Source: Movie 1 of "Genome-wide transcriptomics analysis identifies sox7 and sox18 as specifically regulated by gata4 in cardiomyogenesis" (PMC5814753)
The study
The authors use Xenopus laevis animal cap explants, a pluripotent stem-cell-like embryonic tissue, as an assay for heart muscle differentiation, and ask which genes depend on the individual transcription factors gata4, gata5 and gata6.

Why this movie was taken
It is part of the basic description of the assay, with no gene knocked down. Embryos were injected at the one-cell stage with a low amount of mRNA for activin βB; the animal cap was then cut out and cultured until sibling control embryos reached stage 45. One example explant is shown, in a single panel, in ordinary colour light on a dark blue-grey background; no fluorescent marker is visible. The text cites the movie alongside explants from a myl2-GFP reporter line, but whether this explant carries the reporter is not stated. Movies were taken with a Leica M60 stereomicroscope and a colour HD camera. No clock or scale bar is printed; the frame interval, playback speed and scale are not stated. The paper does not name the individual parts of the explant.

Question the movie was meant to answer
What shape does the explant have at this stage, and does its tissue move or stay still; if it moves, where and with what pattern in time?

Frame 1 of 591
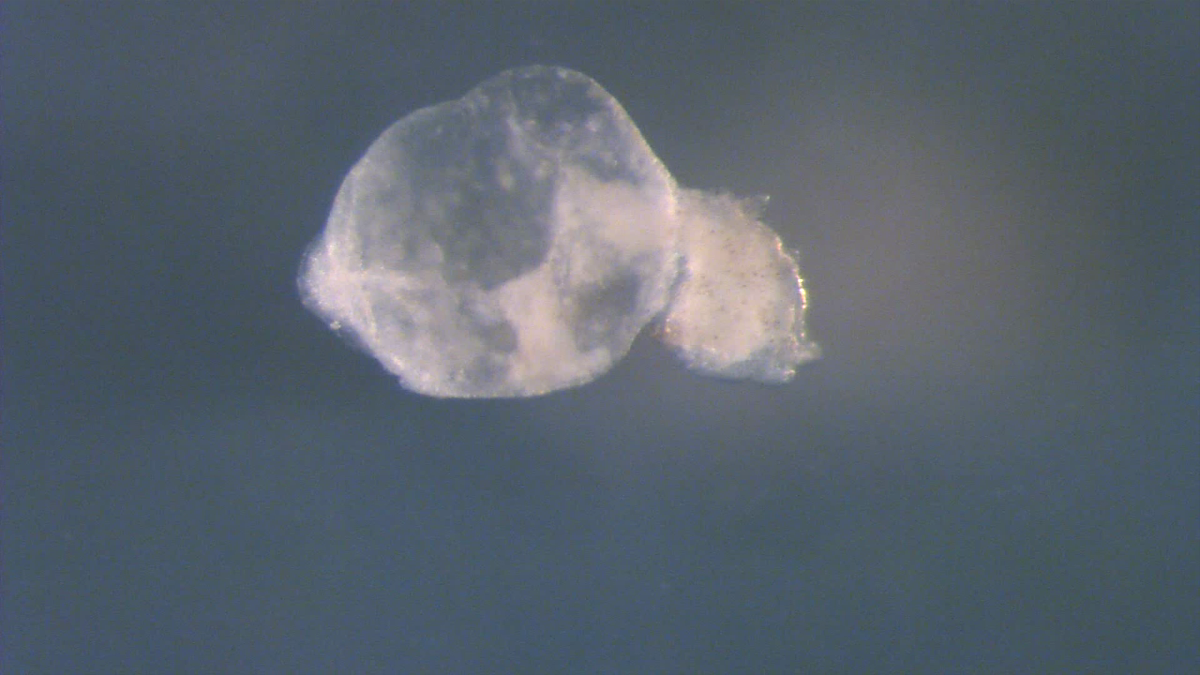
The explant is an animal cap, pluripotent blastula cells that would become ciliated epidermis if left alone. Here activin βB mRNA has redirected some of them: in other work, activin signals through its receptors and Smad2 to induce mesendoderm in a dose-dependent way, and gata4, gata5 and gata6 act downstream as some of those cells become heart muscle. Differentiated cardiomyocytes need no nerve to contract. Pacemaking cells depolarise spontaneously, gap junctions spread the excitation, and calcium entry drives the sarcomeres, so a working patch should shorten rhythmically and repeatedly in the same place. The movie asks whether this explant has built such tissue.

By the equivalent of stage 45, the explant has organised into two unlike parts. A thin, translucent epithelium encloses a large swollen vesicle, probably inflated by ion transport that draws in water, and denser whitish tissue lies in or against its wall as patches and strands. Joined to one side is a compact, opaque lobe with scattered dark specks, perhaps pigment, and a ragged edge; its opacity suggests packed, yolk-rich cells, possibly endoderm. The dense tissue in the vesicle is a candidate for muscle, but contrast alone cannot identify it, and one still frame cannot show whether anything beats.

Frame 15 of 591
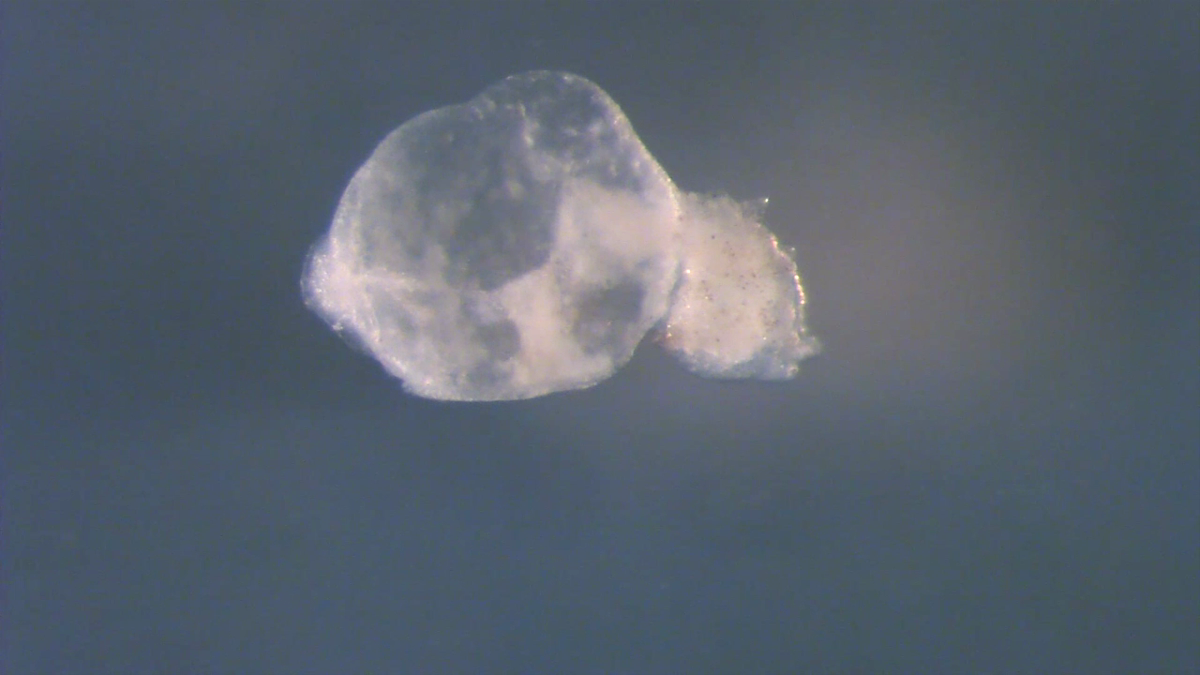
The explant's tissue makes one abrupt stroke and then holds it, with no return so far, so this is not yet a heartbeat. The upper bulge with its strand and the vesicle's far wall are carried toward the attached lobe, and the bulge also dips, moving by about 2% of the vesicle's width. The upper part of the dense patch beside the lobe at first goes the opposite way, into the clear cavity, so tissue converges on the patch's cavity margin. The notch at the bulge's base sharpens. Nearly all of this is over by the middle of the interval. The lobe's centre shifts little, but the lobe rocks by about 2.5 degrees.

One contraction of muscle in or beside the patch could pull the thin, fluid-filled epithelium from both sides this way, and the abrupt start fits it. A slow roll driven by epidermal cilia would carry all parts the same way and is harder to fit, although overlapping layers sliding past each other could look like convergence. Recoil of the same tissue to its earlier shape, followed by repeats, would favour cardiomyocytes.

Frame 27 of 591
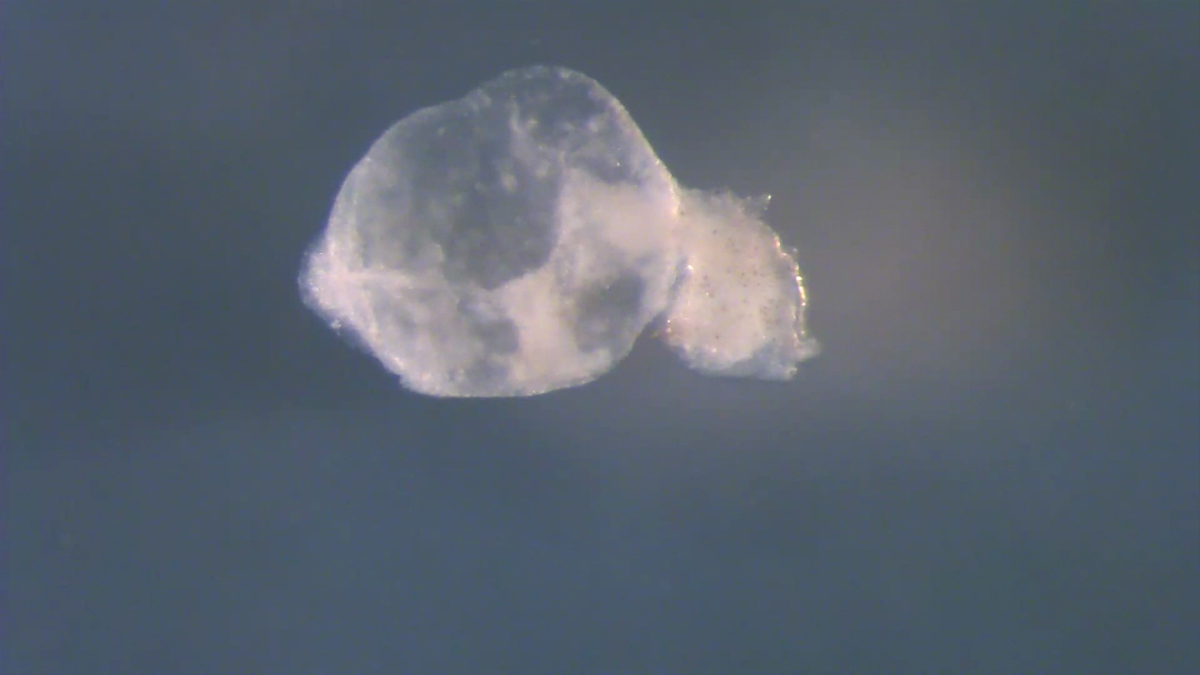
The contractile tissue lets go, giving the first sign of the return movement that was missing earlier. The hold ends early in the interval, and the bulge, its strand and the lower wall then move back in successive steps, away from the attached lobe and up. By the end, the lower wall has recovered about three quarters of its displacement and the bulge between half and two thirds. The notch at the bulge's base becomes shallower. The dense patch also rises and swings toward the lobe, and the lobe rocks most of the way back.

This graded return, slower than the stroke, is what relaxation would look like: calcium is probably being cleared from muscle cells while the stretched wall and enclosed fluid push the tissue back. The opening stroke was therefore probably the contraction. A fast stroke, a short hold and a slower release at one site are hard to explain by slow rolling driven by cilia. One incomplete return does not establish rhythm; repeated cycles at this site would point to cardiomyocytes.

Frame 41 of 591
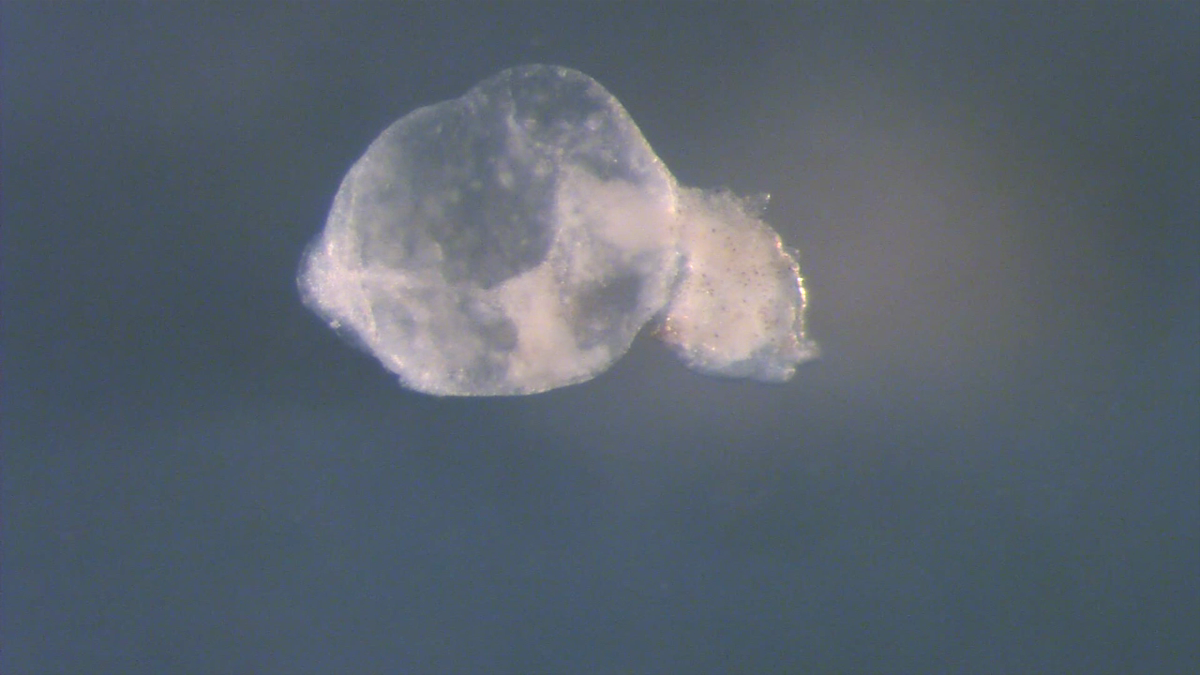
The contractile tissue finishes relaxing. The bulge and its strand continue the same return, away from the lobe and up, in ever smaller steps until they settle near the end of the interval. The margin of the dense patch that faces the clear cavity edges away from the lobe in the same slow settling, and the patch and strand regain fine texture as they come back toward the focal plane. The notch at the bulge's base stays shallow. The lobe completes its small rocking return, and the vesicle's opposite tip moves very little.

No new stroke occurs here, so there is no sign of renewed tension. The steadily slowing approach to one form suggests passive recoil: once cross-bridges let go, the elastic wall and its fluid probably draw the tissue back to a resting shape. The stroke, hold and release now make one complete cycle, much as a cardiac twitch would, but a single cycle cannot yet show a regular rhythm.

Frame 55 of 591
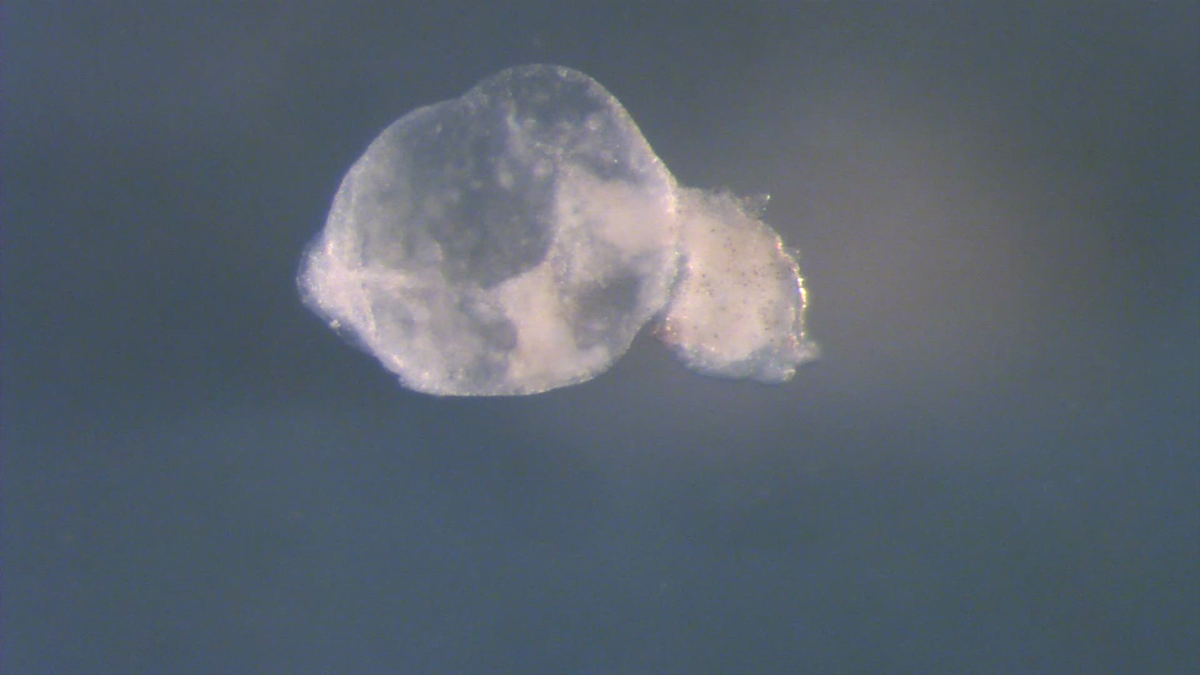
The explant is at rest. The bulge, its basal notch, the strand beneath it and the dense patch beside the lobe all keep the shape they settled into after the last recovery, and neither the lobe nor the vesicle's opposite tip visibly moves.

This pause shows that the movement comes in separate episodes. Cilia beat continuously and would be expected to keep a free explant drifting or turning, so the stillness further weakens ciliary rolling as the main cause. If muscle is responsible, the held shape is probably its relaxed state, with calcium cleared from the cytoplasm and the fluid-filled wall setting the form. Another departure from this shape and return to it would show that the stroke repeats; the rhythm remains unproven.

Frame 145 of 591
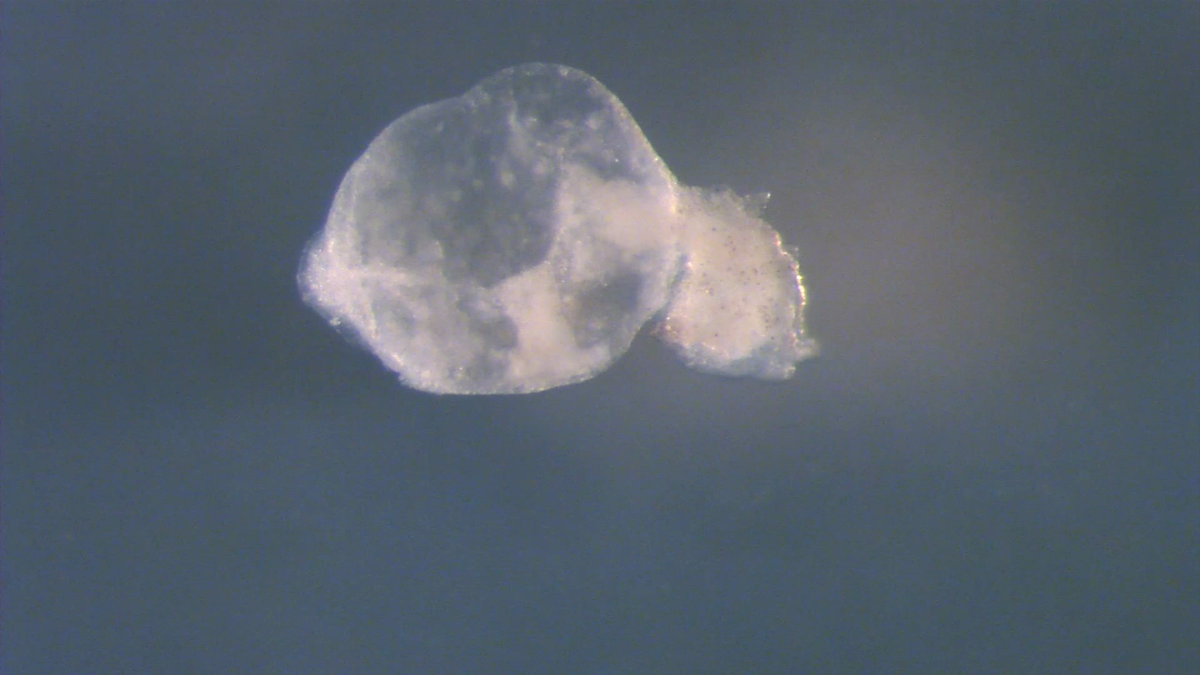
The explant twitches twice and returns close to the same resting shape each time, which passes the test I set earlier. The first stroke comes almost at once after the pause and the second about 55 frames later, with a quiet spell between them. Each time, the upper bulge and strand dip and are pulled toward the lobe, while the upper part of the patch first moves into the clear cavity to meet them. The patch's texture smooths and stays smooth while it is displaced, so the tissue probably leaves the focal plane. The lobe does not travel far but rocks slightly as its junction is drawn down.

A fast stroke, a slower recovery and a pause fit a cardiac cycle: probably calcium entry shortens sarcomeres in muscle in or beside the patch, then calcium is cleared and the fluid-filled wall helps restore the shape.

The restored posture also argues against rolling by cilia. Activin can induce skeletal muscle too, but repeated, self-resetting twitches in a nerve-poor explant favour cardiomyocytes. Without a known frame interval, I cannot give a rate.

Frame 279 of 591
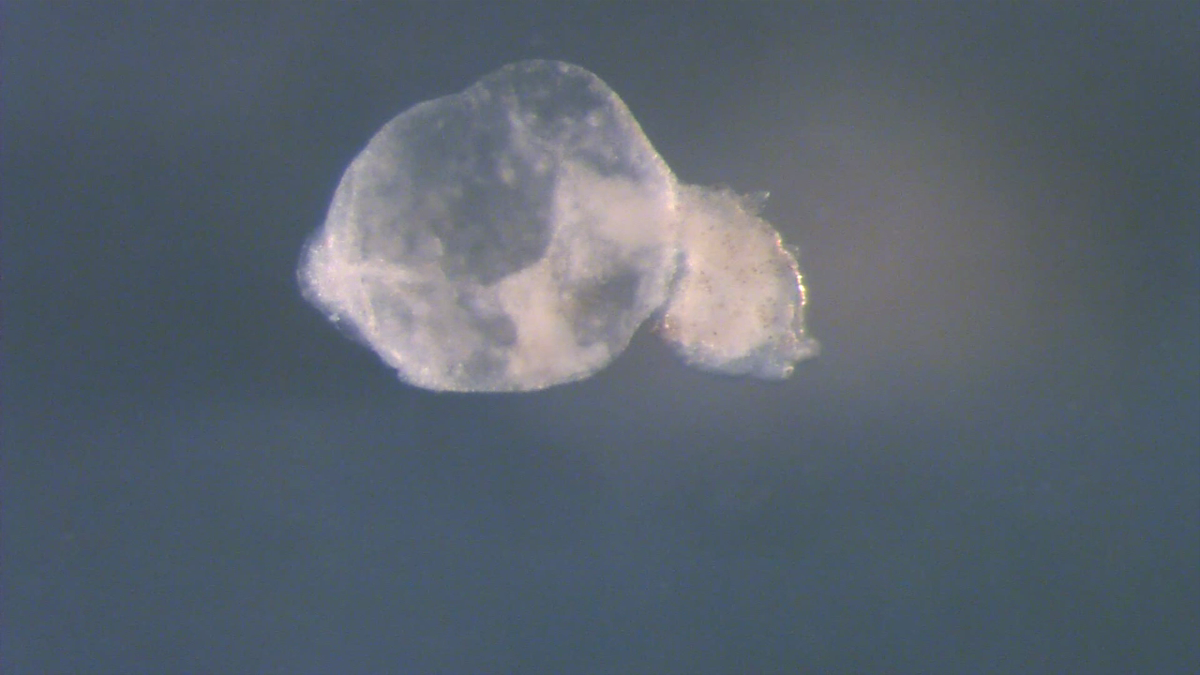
The explant keeps beating, and its contractile tissue returns to nearly the same form after two more full cycles, so the twitches belong to a recurring movement with about the same spacing. In each cycle the strand beneath the bulge and the patch beside the lobe deform together and lose fine texture. They hold for a short time, then regain their sharp outlines gradually as the tissue recoils, and rest before the next stroke. The lobe again rocks rather than travels.

The same site working each time points to a fixed patch of coupled muscle, probably cardiomyocytes with their own pacemaker cells, although nothing here marks the pacemaker or shows excitation spreading.

At the very end the patch's texture softens again, its upper part edges into the cavity and the bulge starts toward the lobe: a third stroke is beginning. The preserved anatomy shows no lasting remodelling, only a slow upward drift of the whole explant that is somewhat larger in the vesicle.

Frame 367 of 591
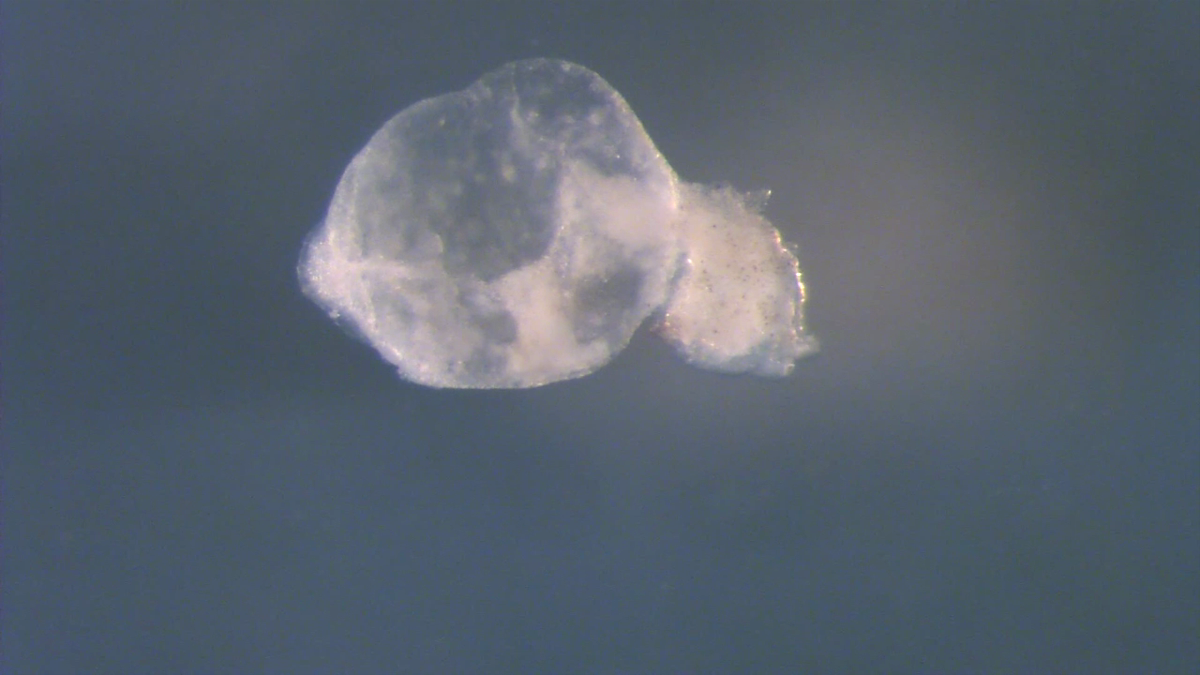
The contractile tissue is still beating from the same site, and at rest it keeps almost exactly the form it had before. The stroke that was just starting runs to completion, and a second full beat follows about 55 frames later. In each, the patch loses fine texture as the stroke starts, the bulge and strand are pulled down and toward the lobe, and the clear window in the patch shifts with them without narrowing. The tissue holds briefly, then recoils more slowly than it contracted. It lies nearly still for a little under half of the cycle; at the end it is in the last part of the second recovery.

A quiet interval between twitches suggests pacemaker cells, probably cardiomyocytes, depolarising gradually to threshold, then the patch firing together through gap junctions. Without a frame interval I cannot call this slow or fast. The unchanged resting form suggests that calcium is cleared well between beats, with no visible sustained contracture.

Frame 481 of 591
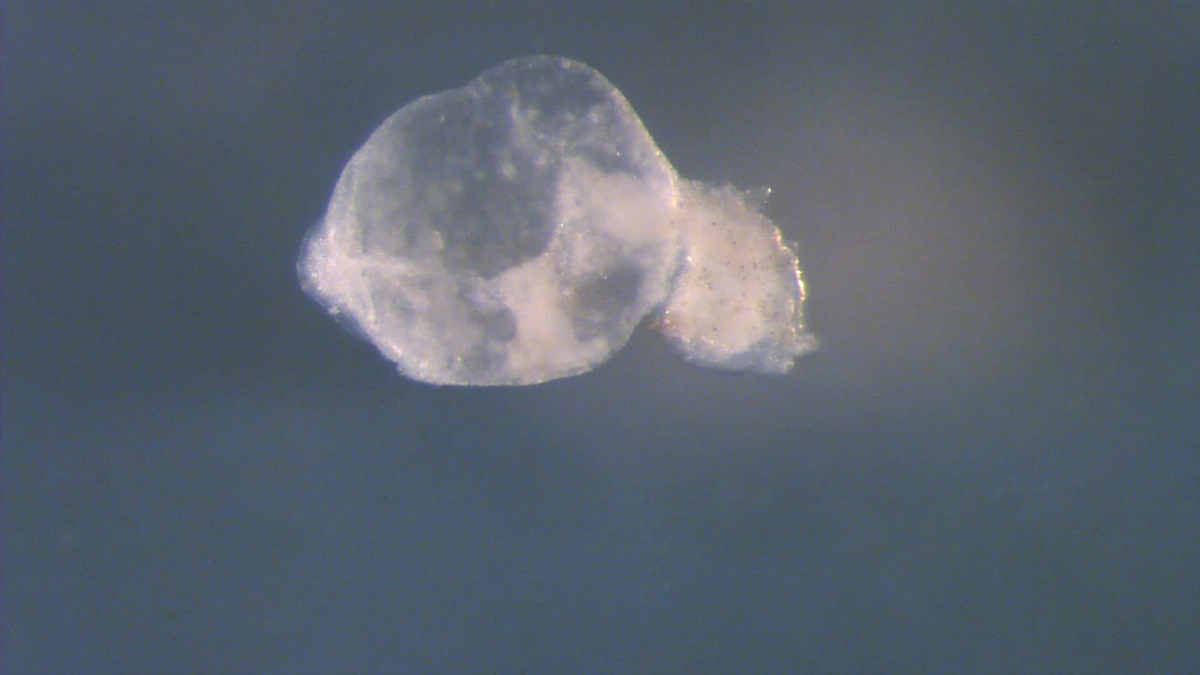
The contractile tissue completes two more beats and almost recovers from the second by the end. Its resting anatomy is essentially unchanged: the strand, the dense patch and its window keep their arrangement, with only a slight drift of the whole explant. In each cycle the patch loses texture as the first small step of the stroke begins. The bulge and strand then dip and move toward the lobe, while the vesicle's lower wall shifts outward. The lower wall and the lobe recover first, and the bulge's return from the lobe comes last.

The outward shift of the lower wall may be the enclosed fluid passing force across the compliant wall, although the vesicle being drawn down with its junction to the lobe would look similar. Either way, not every moving region need contain muscle.

The repeated sequence suggests a stable pacemaker and consistent coupling, probably among cardiomyocytes. Relaxation probably reflects calcium being pumped back into stores and out of the cells, but only a cardiac marker or calcium reporter could confirm these points.

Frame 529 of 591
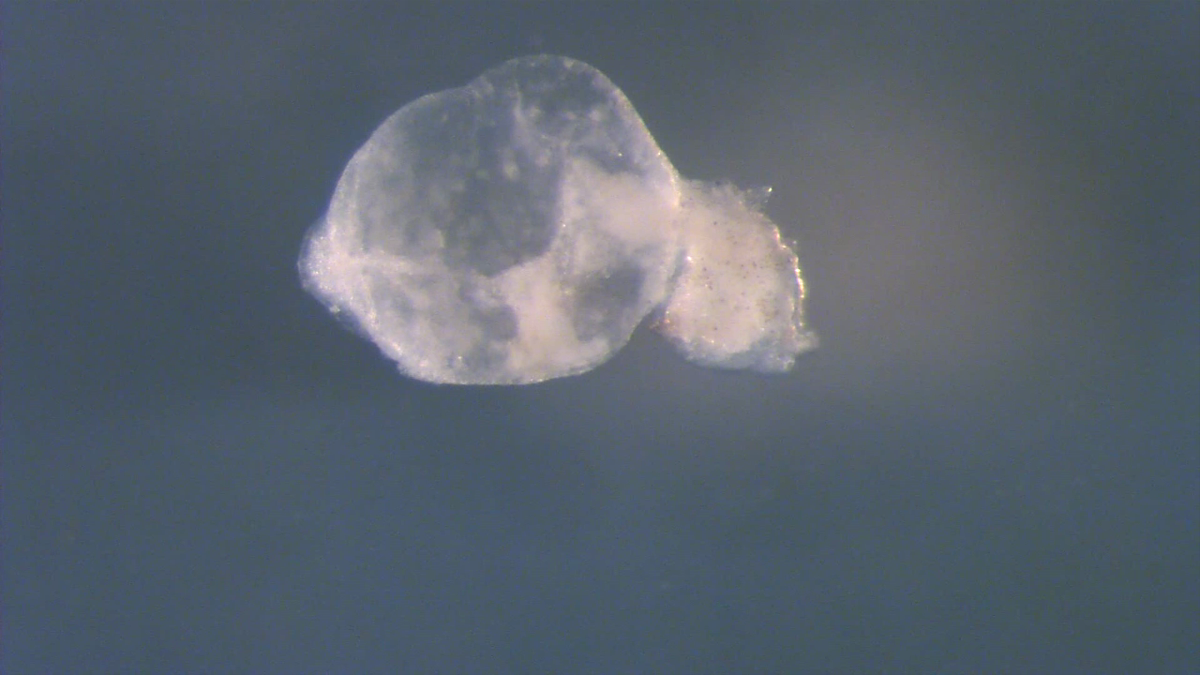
The contractile tissue beats once more in this interval and is caught still relaxing from it, with no visible sign of failing or remodelling. The stroke comes about halfway through, by nearly the same distance as earlier beats. The strand, the dense patch and its window then move back toward their earlier arrangement. The lower wall is already home, whereas the bulge is still drawn toward the lobe and the lobe is still slightly rocked. The vesicle stays inflated and the lobe keeps its form, so the epithelium probably remains sealed while the muscle works against it.

Such persistence needs continued ATP supply for myosin and for calcium removal, plus firm attachment of the muscle to the wall. It fits self-paced cardiomyocytes better than an occasional skeletal twitch, though cell identity remains unproven.

The uneven recovery suggests that tension lingers longest near the bulge and patch, or that the thin wall there recoils more slowly; the movement alone cannot separate these.

